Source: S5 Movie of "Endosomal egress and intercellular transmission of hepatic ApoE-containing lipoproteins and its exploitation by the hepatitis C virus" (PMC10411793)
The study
The authors tag apolipoprotein E (ApoE) with fluorescent proteins to follow its route through cultured human hepatoma cells, and ask how HCV proteins relate to that route.

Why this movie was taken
To follow ApoE and two HCV proteins together in living cells. Huh7-Lunet cells stably express mTurquoise2-tagged ApoE and the HCV assembly proteins core to NS2, with eYFP on the envelope protein E2. They were electroporated with a self-replicating subgenomic HCV RNA encoding the replicase proteins, with mCherry on NS5A. Left panel: ApoE (green) and NS5A (red) merged; middle: NS5A alone (red); right: E2 alone (cyan). Spinning-disk confocal with low laser exposure, one frame every 30 min. The printed clock gives hours:minutes after electroporation; the file covers 25:30 to 54:00 h. Scale bar 10 µm.

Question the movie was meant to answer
Where are ApoE, NS5A and E2 in the cell, and do their signal levels, distribution or overlap change over time?

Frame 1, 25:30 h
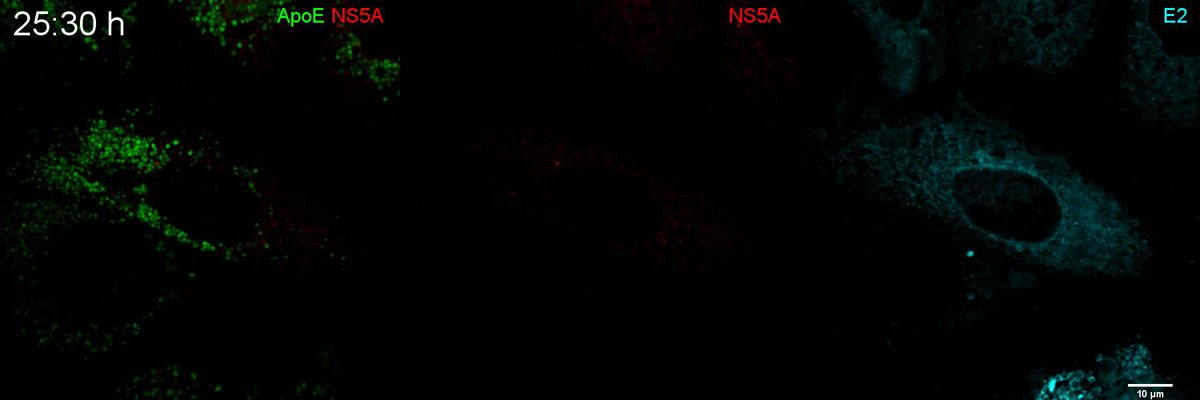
These Huh7-Lunet hepatoma cells pair a host lipoprotein pathway with a split HCV system. Hepatocyte ApoE normally enters the ER lumen, joins lipoproteins and leaves through the Golgi and vesicles; some also traffics through endosomes. E2 is an ER-retained envelope glycoprotein. NS5A sits on the cytosolic face of ER-derived membranes and lipid droplets, linking RNA replication to assembly. HCV particles are known to carry ApoE, so the movie asks where these partners might meet. ApoE and E2 are made constitutively here, whereas NS5A must come from the electroporated RNA, so its signal reports replicon expression.

At 25:30 h, replicon expression looks low or early in the central cell: NS5A is a faint cytoplasmic haze with a few puncta, clearest on the side of the nucleus where ApoE is sparse. E2 already fills a reticular ER and outlines the nuclear envelope. ApoE occupies many discrete puncta, probably secretory or endosomal vesicles, crowded on the opposite side of the nucleus and along its edge. Only a few spots beside the nucleus show both ApoE and NS5A, too few to distinguish association from chance proximity. A neighbour has ApoE puncta but little detectable E2 or NS5A, so expression varies between cells.

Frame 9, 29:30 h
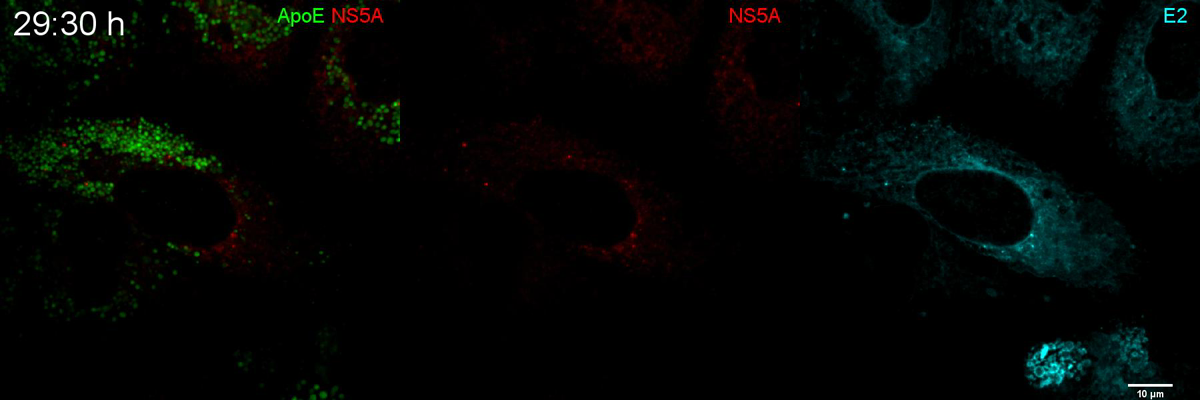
Replicon translation is now overtaking the starting state: NS5A rises nearly threefold around the central nucleus, and more than doubles in two upper neighbours that were similarly faint at 25:30 h, while a third is only just becoming detectable. That is expected if incoming RNA is replicating and feeding viral protein synthesis at its own pace in each cell. In the central cell, NS5A gathers against the ApoE-poor end of the nucleus as small perinuclear foci, probably on remodelled ER membranes.

E2 still fills the ER and nuclear envelope, with no comparable rise, but from about 27:30–28:00 h part of it concentrates into bright dots at that same nuclear edge. Most match NS5A foci, including one further out in the cytoplasm. NS5A may be drawing E2 to shared ER sites, plausibly through NS2, whose ER-derived dots contain both E2 and NS5A in infected cells [PMC3037360]; local membrane crowding or spectral bleed-through could also contribute.

The nucleus slides about 11 µm toward the ApoE-rich end between 27:30 and 28:30 h, while the cell's opposite tip barely moves, then comes partway back. ApoE vesicles meanwhile gather in a dense band along one flank and thin along the other, probably displaced by the nucleus as well as transported. Most remain separate from NS5A.

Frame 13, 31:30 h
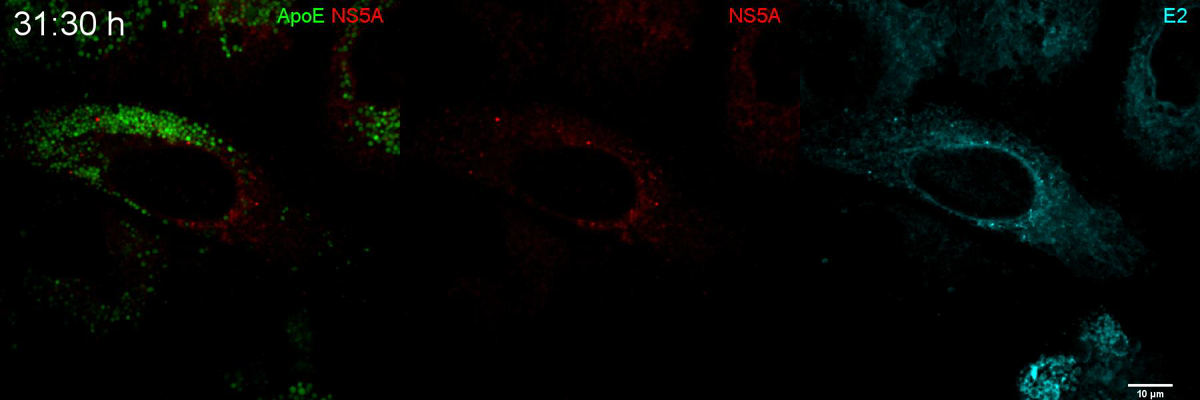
Replicase protein keeps building up in the central cell, but slowly and locally. NS5A thickens into a patchy crescent around the ApoE-poor end of the nucleus and by 31:30 h reaches along the adjoining nuclear rim, consistent with continued translation and growth of membrane-bound NS5A clusters. Two upper neighbours show no matching rise, perhaps because their in-focus section changed, while a third, almost NS5A-blank at first, is slowly switching on.

E2 stays mostly in the ER and nuclear envelope. Its small concentrated pool still meets NS5A: dots on both nuclear flanks coincide, including one facing the ApoE band from about 30:00 h. This strengthens the case for shared ER sites, although bleed-through is not excluded.

ApoE vesicles pack more tightly along one flank, with a single file in the thin cytoplasm beside the opposite rim. A bright NS5A focus lies among them by 31:00 h, yet nearly all ApoE vesicles lack detectable NS5A. That is what separate compartments would give: luminal ApoE carriers versus cytosol-facing NS5A. Brief contacts between the 30-min frames would be missed.

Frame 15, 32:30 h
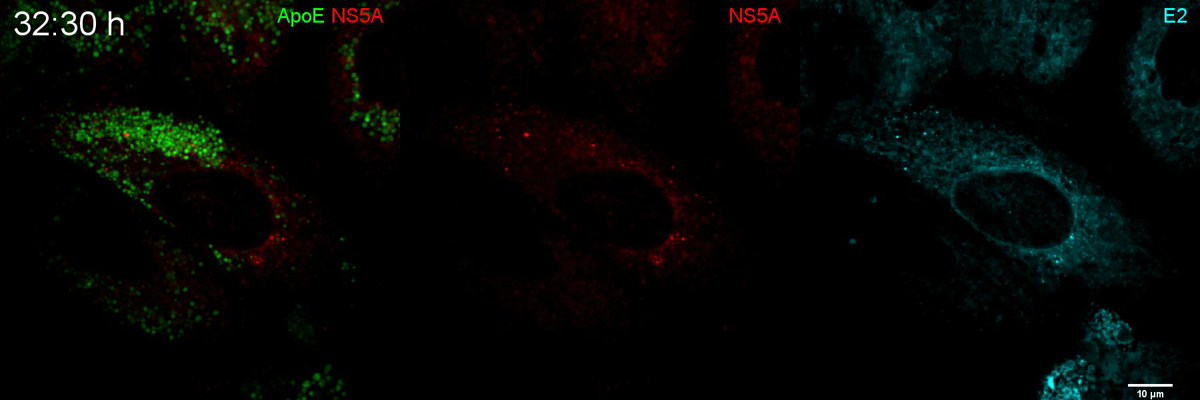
The central cell is migrating, carrying its viral membranes along: the nucleus advances about 10 µm in an hour toward the ApoE-poor end while the ApoE-rich end retracts. That retraction probably helps shorten and compact the ApoE vesicle band behind and beside the nucleus. A few ApoE carriers also gather on the opposite rim, close to the NS5A crescent.

NS5A now extends beyond that crescent as a stronger haze with scattered foci through the ApoE-rich cytoplasm, as expected if replicase translation continues across the ER. NS5A also rises modestly in the upper neighbours, after appearing flat in the last interval.

E2 keeps its ER network, yet bright dots in the ApoE-rich end coincide with NS5A foci. The E2-rich nuclear envelope is not matched in NS5A, arguing against simple bleed-through, though autofluorescent lysosomes could mimic shared dots. One NS5A focus lies against ApoE vesicles; in such crowding, chance contact remains likely, and most carriers still lack NS5A.

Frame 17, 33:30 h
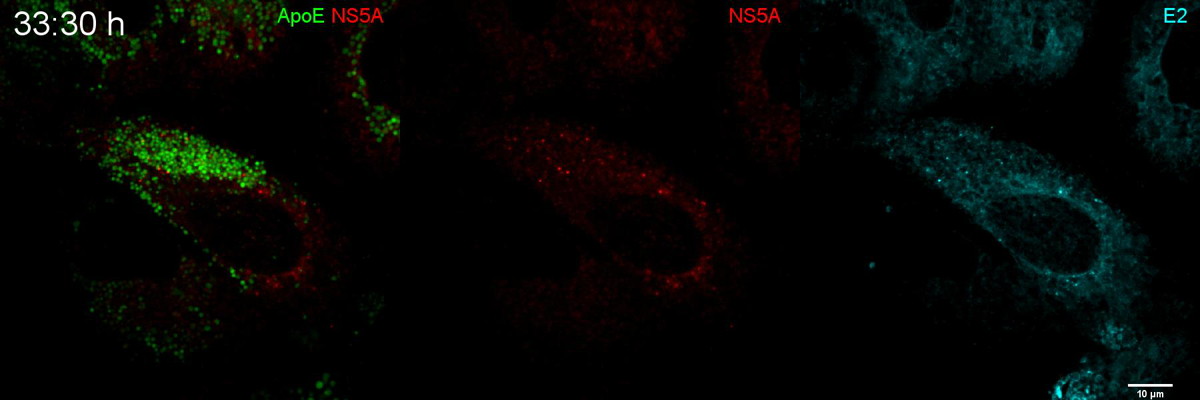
Replicase protein is spreading from the leading perinuclear crescent into many sites at the ApoE-rich end. One dominant NS5A focus there at 32:30 h gives way to a small cluster by 33:00 h and to numerous dispersed foci by 33:30 h, over a slightly brighter haze. Continued translation with new clusters forming on the ER fits this, but so would existing clusters splitting or moving, since individual foci cannot be followed across 30-min gaps.

E2 follows part of this spread: its dots become more numerous in the same cytoplasm, and several match NS5A foci, including a persistent pair beside the nucleus next to the ApoE band. Most E2 stays reticular. Its softer nuclear outline probably reflects a focal shift.

More NS5A foci now lie in gaps or along the edge of the packed ApoE vesicles, and a few overlap them. This raises opportunities for contact, but most vesicles still lack detectable NS5A. The cell keeps migrating, its nucleus advancing roughly 9 µm while the ApoE band follows largely intact.

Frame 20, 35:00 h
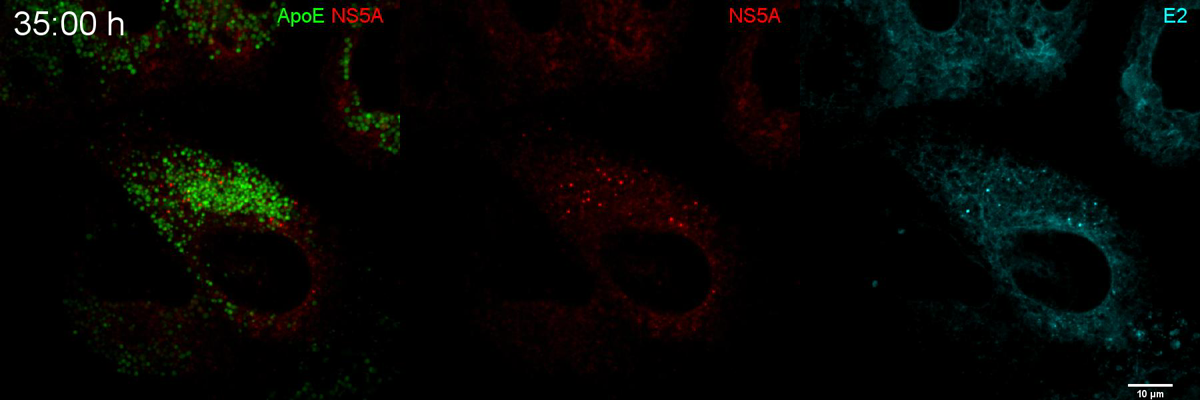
NS5A in the central cell is shifting its weight from the leading end of the nucleus to the ApoE-rich side. At the leading end the patchy crescent fades by 35:00 h to a thin haze, about a fifth weaker, while NS5A among the ApoE vesicles strengthens by about the same proportion. The brightest foci there gain about a third in contrast, most clearly by 34:30 h, without becoming fewer. Clusters may be recruiting NS5A from the surrounding ER or from new translation; a focal shift could also contribute.

A small pool of E2 follows this: its brightest dots, including a pair between the nucleus and the ApoE band, sit at NS5A foci. Many other NS5A foci lack a bright E2 dot, which suggests that E2 joins only some sites and also argues against simple bleed-through. Most E2 remains in the ER.

The ApoE band loosens at its trailing side, and NS5A foci now lie within it as well as at its margin. Overlap stays sparse, so mixing has increased more than clear co-localization. The nucleus advances about 9 µm in 90 min, somewhat slower than before, while ApoE vesicles clear the trailing tip, where ER-resident E2 persists.

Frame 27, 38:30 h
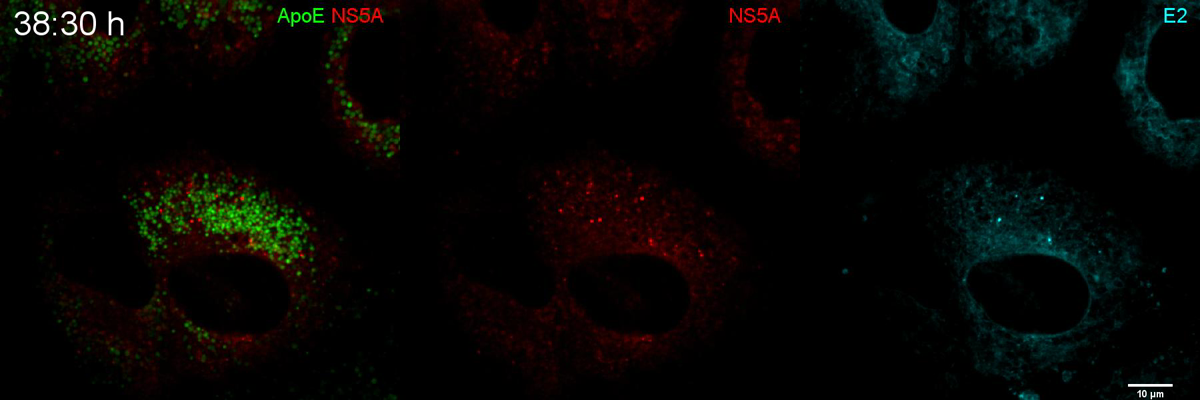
The central cell has stopped its steady advance. Its nucleus drifts back about 6 µm, mostly by 36:30, then moves sideways after 37:30, while the trailing tip draws in and the cell becomes broader. During this reshaping the ApoE band loosens into an arc, and a strip rich in NS5A haze and ER-resident E2 widens between it and the nucleus. ApoE carriers and viral ER thus remain largely sorted into neighbouring zones, probably by cytoskeletal positioning of vesicles.

NS5A foci persist through the ApoE arc, and NS5A haze strengthens beyond its outer edge and in the lower-left neighbour, consistent with continued replicon expression. E2 now has fewer prominent dots; the brightest three at 38:30 h all match NS5A foci, supporting selective recruitment. Reticular E2 dims by about a quarter, around the nucleus as well as peripherally, and it also falls in upper neighbours; bleaching, focus or loss of E2 could explain that. One of these shared dots, at the inner edge of the arc, also touches or partly overlaps ApoE. It is a candidate three-way meeting site, but crowding alone could produce it.

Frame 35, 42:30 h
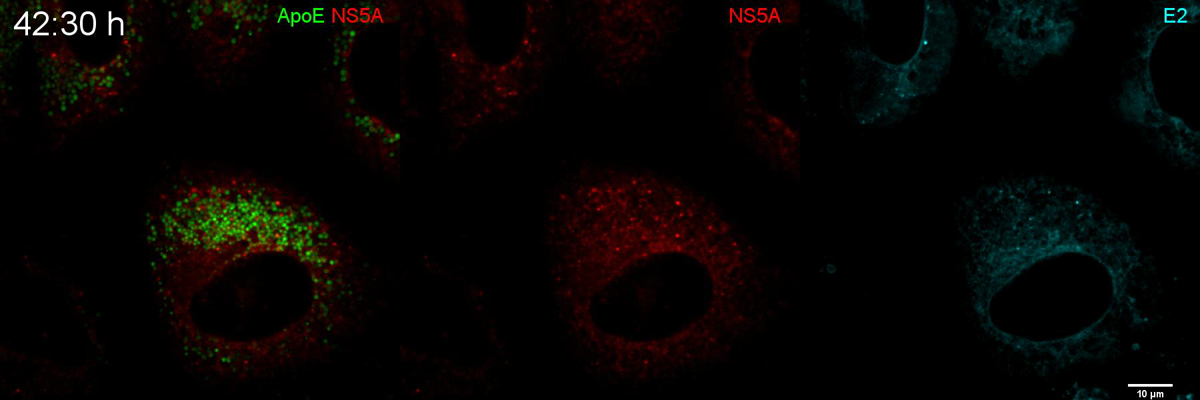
Replicase protein keeps accumulating in the central cell, now across the ER rather than at a few sites. NS5A foci multiply from about 40:00 h within the ApoE arc and along its outer edge. NS5A haze also thickens in the E2-rich ER wedge beside the nucleus. This fits continued replicon translation seeding new membrane clusters.

E2 does not rise with it: reticular E2 dims further here and in neighbours, and its prominent dots dwindle to a few. Two stand out at 40:00 h, both at NS5A foci. The one toward the outer edge of the ApoE arc can be followed in every frame to 42:30 h, always with NS5A; the inner one fades in and out. At least one shared site therefore lasts for hours, which fits retention on the ER, where E2-positive NS5A puncta have been reported as less mobile than E2-negative ones [PMC7919264]. In an upper neighbour, a new E2 dot beside the nucleus matches NS5A from 40:30 h, as NS5A foci there brighten, so this pairing is not unique to one cell.

ApoE carriers stay in their arc while the cell rounds and its nucleus tilts. A few overlap NS5A, notably around 40:00 h and along the nuclear rim later; most do not, despite more NS5A foci, so crowding could explain these contacts.

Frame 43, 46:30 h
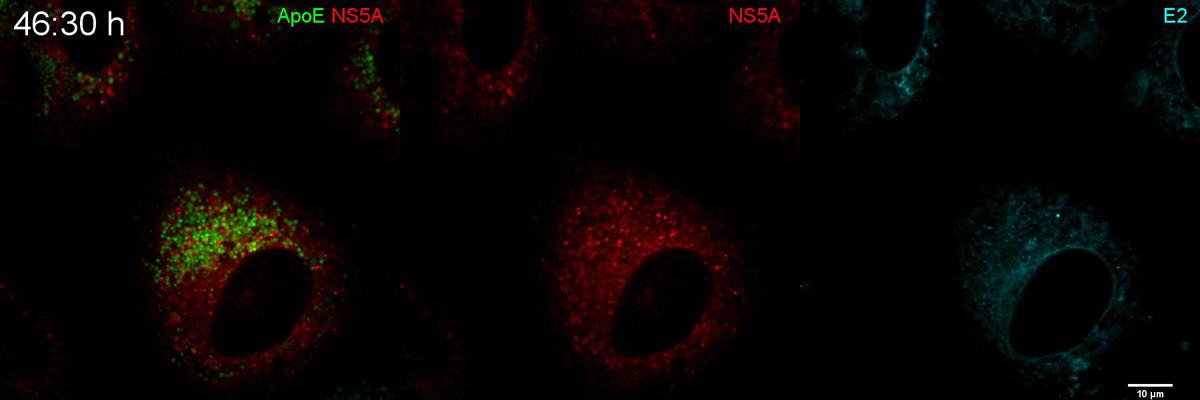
Replicase protein is still building up, but now mainly by filling in an established pattern. In the central cell, NS5A haze deepens across the ER wedge beside the nucleus, and bright foci become more common inside the ApoE arc, particularly from about 44:00 h. Continued replicon translation fits, though the rise is modest and nearly pauses after 45:00 h.

ApoE carriers remain clustered while the nucleus turns steadily steeper, and their arc shifts toward one side with it, suggesting that the cytoskeleton repositions nucleus and vesicles together. The arc looks somewhat dimmer and looser by 46:30 h; secretion, bleaching or focus could explain that. More vesicles touch or overlap NS5A from 44:30 h, but both are dense there, and most ApoE still lacks a clear NS5A partner.

E2 does not follow NS5A upward; its ER network is nearly level. Two bright dots, one near the nuclear rim and one farther out, persist through about 45:00 h at NS5A foci before one prominent dot remains. A rounded E2-rich patch also fills an ApoE-free gap on the inner side of the arc from about 44:00 h, probably an ER pocket from which vesicles are excluded. In an upper neighbour, E2 gathers beside the nucleus in an NS5A-rich area, again favouring local recruitment over a general increase.

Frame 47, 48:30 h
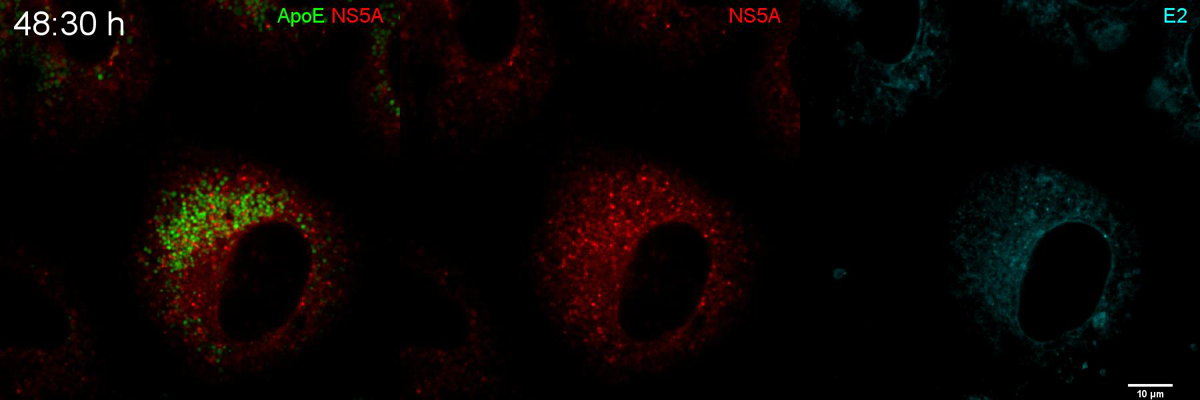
Replicase protein is still accumulating in the central cell. The gain is modest but broad: by 48:30 h NS5A foci are more numerous beyond the outer edge of the ApoE arc and in the ER wedge beside the nucleus, consistent with continued replicon translation. In the upper-left neighbour ApoE vesicles dim while NS5A holds its level.

E2–NS5A sharing changes place rather than ending. The E2 dot toward the outer side of the ApoE arc, which had stayed at an NS5A focus since about 40:00 h, is last clear at 47:00 h. From that frame a second dot stands on the upper nuclear rim and brightens through 48:30 h, again at an NS5A focus. So individual sites last for hours but are eventually lost or leave the focal plane. From about 47:30 h, a compact E2 patch becomes clear near the lower nuclear rim, in a small area with little NS5A or ApoE. This may be an ER-derived inclusion or degradative compartment, and it argues against bleed-through.

ApoE carriers keep their arc as the nucleus turns more upright. Their signal remains strong, so the looser, dimmer arc noted at 46:30 h was not sustained loss. NS5A contacts still involve only a minority of vesicles.

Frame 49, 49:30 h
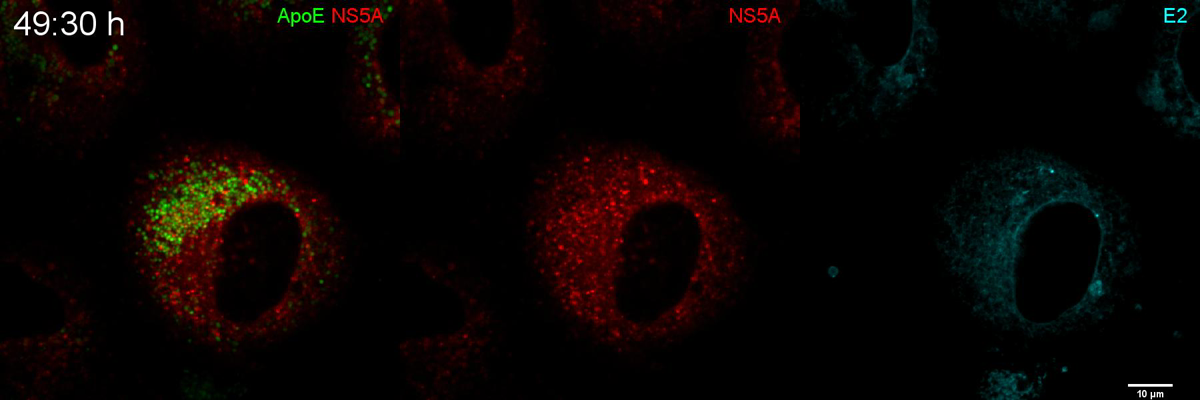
Replicase protein is still rising in the central cell, by roughly a tenth in this hour. NS5A foci brighten on both sides of the ApoE arc and toward the lower cytoplasm, probably from continued translation and clustering, though a small focal shift could add to this.

E2 gains concentrated sites. The rounded E2 patch in the ApoE-free gap at the inner edge of the arc shows a brighter dot at 49:00 h, and a new dot at the arc's outer edge by 49:30 h sits at an NS5A focus. A third, on the upper nuclear rim, persists throughout at NS5A with an ApoE vesicle close by, a candidate three-way contact. The E2 patch near the lower rim remains NS5A-poor.

ApoE vesicles stay in their arc with more mixed ApoE–NS5A spots, but packing could explain these. The cell is moving again, its nucleus advancing about 4 µm toward the upper neighbours. Below, part of another cell comes into view with reticular E2, faint ApoE and little NS5A, so E2 does not depend on replicon expression.

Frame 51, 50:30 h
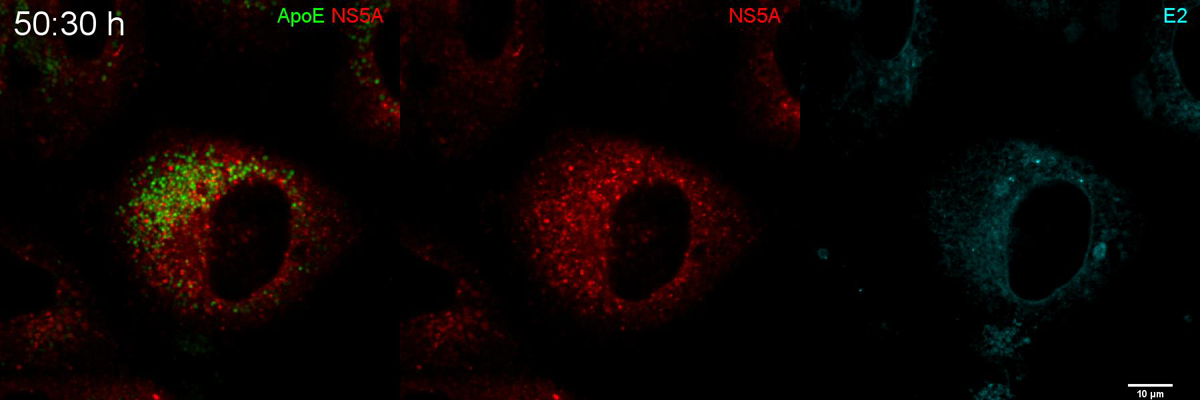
E2–NS5A sharing holds at fixed places while NS5A itself levels off. The E2 dots at the upper nuclear rim and outer edge of the ApoE arc remain at 50:00 and 50:30 h, each at an NS5A focus, with ApoE vesicles close to the rim site. Persistence alongside a reticular E2 pool fits local retention on ER membranes. The E2 patch at the inner arc, which already filled an ApoE-free gap, brightens as paired dots at 50:00 h and a broader patch by 50:30 h, edged by NS5A.

The lower-rim E2 body is compact and fills a hole in the NS5A signal, supporting an inclusion or swollen ER pocket rather than an assembly site.

NS5A in the central cell rises only a little to 50:00 h and is then level: haze strengthens around the arc but thins on the opposite side, where the cell draws out into a point, suggesting redistribution more than new synthesis. ApoE carriers stay clustered, and most lack NS5A. The cell keeps migrating toward the upper neighbours: its nucleus advances about 4 µm more than they shift, and the E2-positive cell below draws up behind it.

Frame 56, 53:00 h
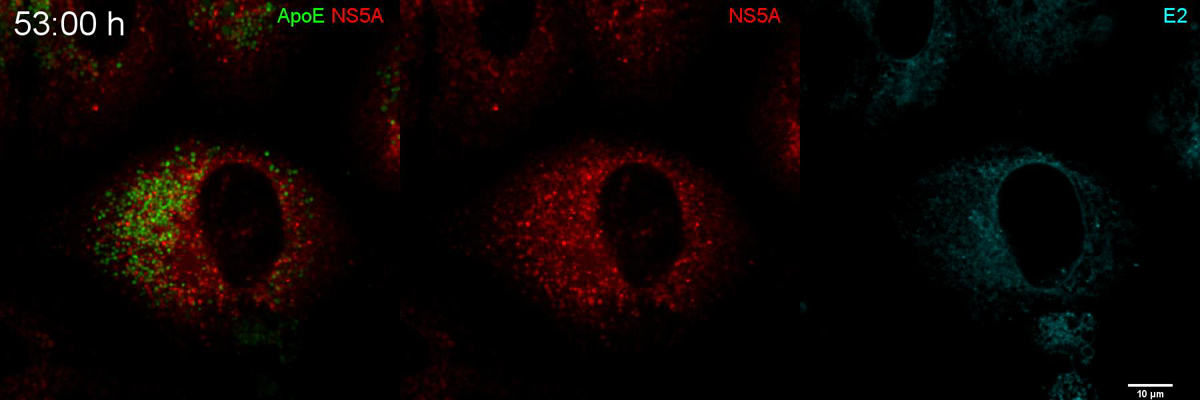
The central cell is repolarizing: its ApoE-rich side stretches into a tapered end while the opposite point shortens. The ApoE arc thins over the top of the nucleus and becomes a looser patch extending into the new taper, with scattered carriers more evident on the far flank. Vesicle transport along a reorganizing cytoskeleton probably explains this, although the nucleus also tilts.

NS5A shows no clear net rise. Its haze still fills the ER wedge between nucleus and ApoE patch, while foci persist among the carriers and spread along the far flank. Replicon expression may be nearing a plateau, though bleaching could hide synthesis. Mixed ApoE–NS5A spots remain a minority.

E2 dots near the upper rim last through about 52:00 h, then fade by 53:00 h, so these sites are persistent for hours but not permanent. The NS5A-poor E2 body is visible until 52:30 h and then disappears, through dispersal or loss of focus. The E2-positive, NS5A-poor cell below shows ring-like E2 structures, perhaps swollen ER or blebs.

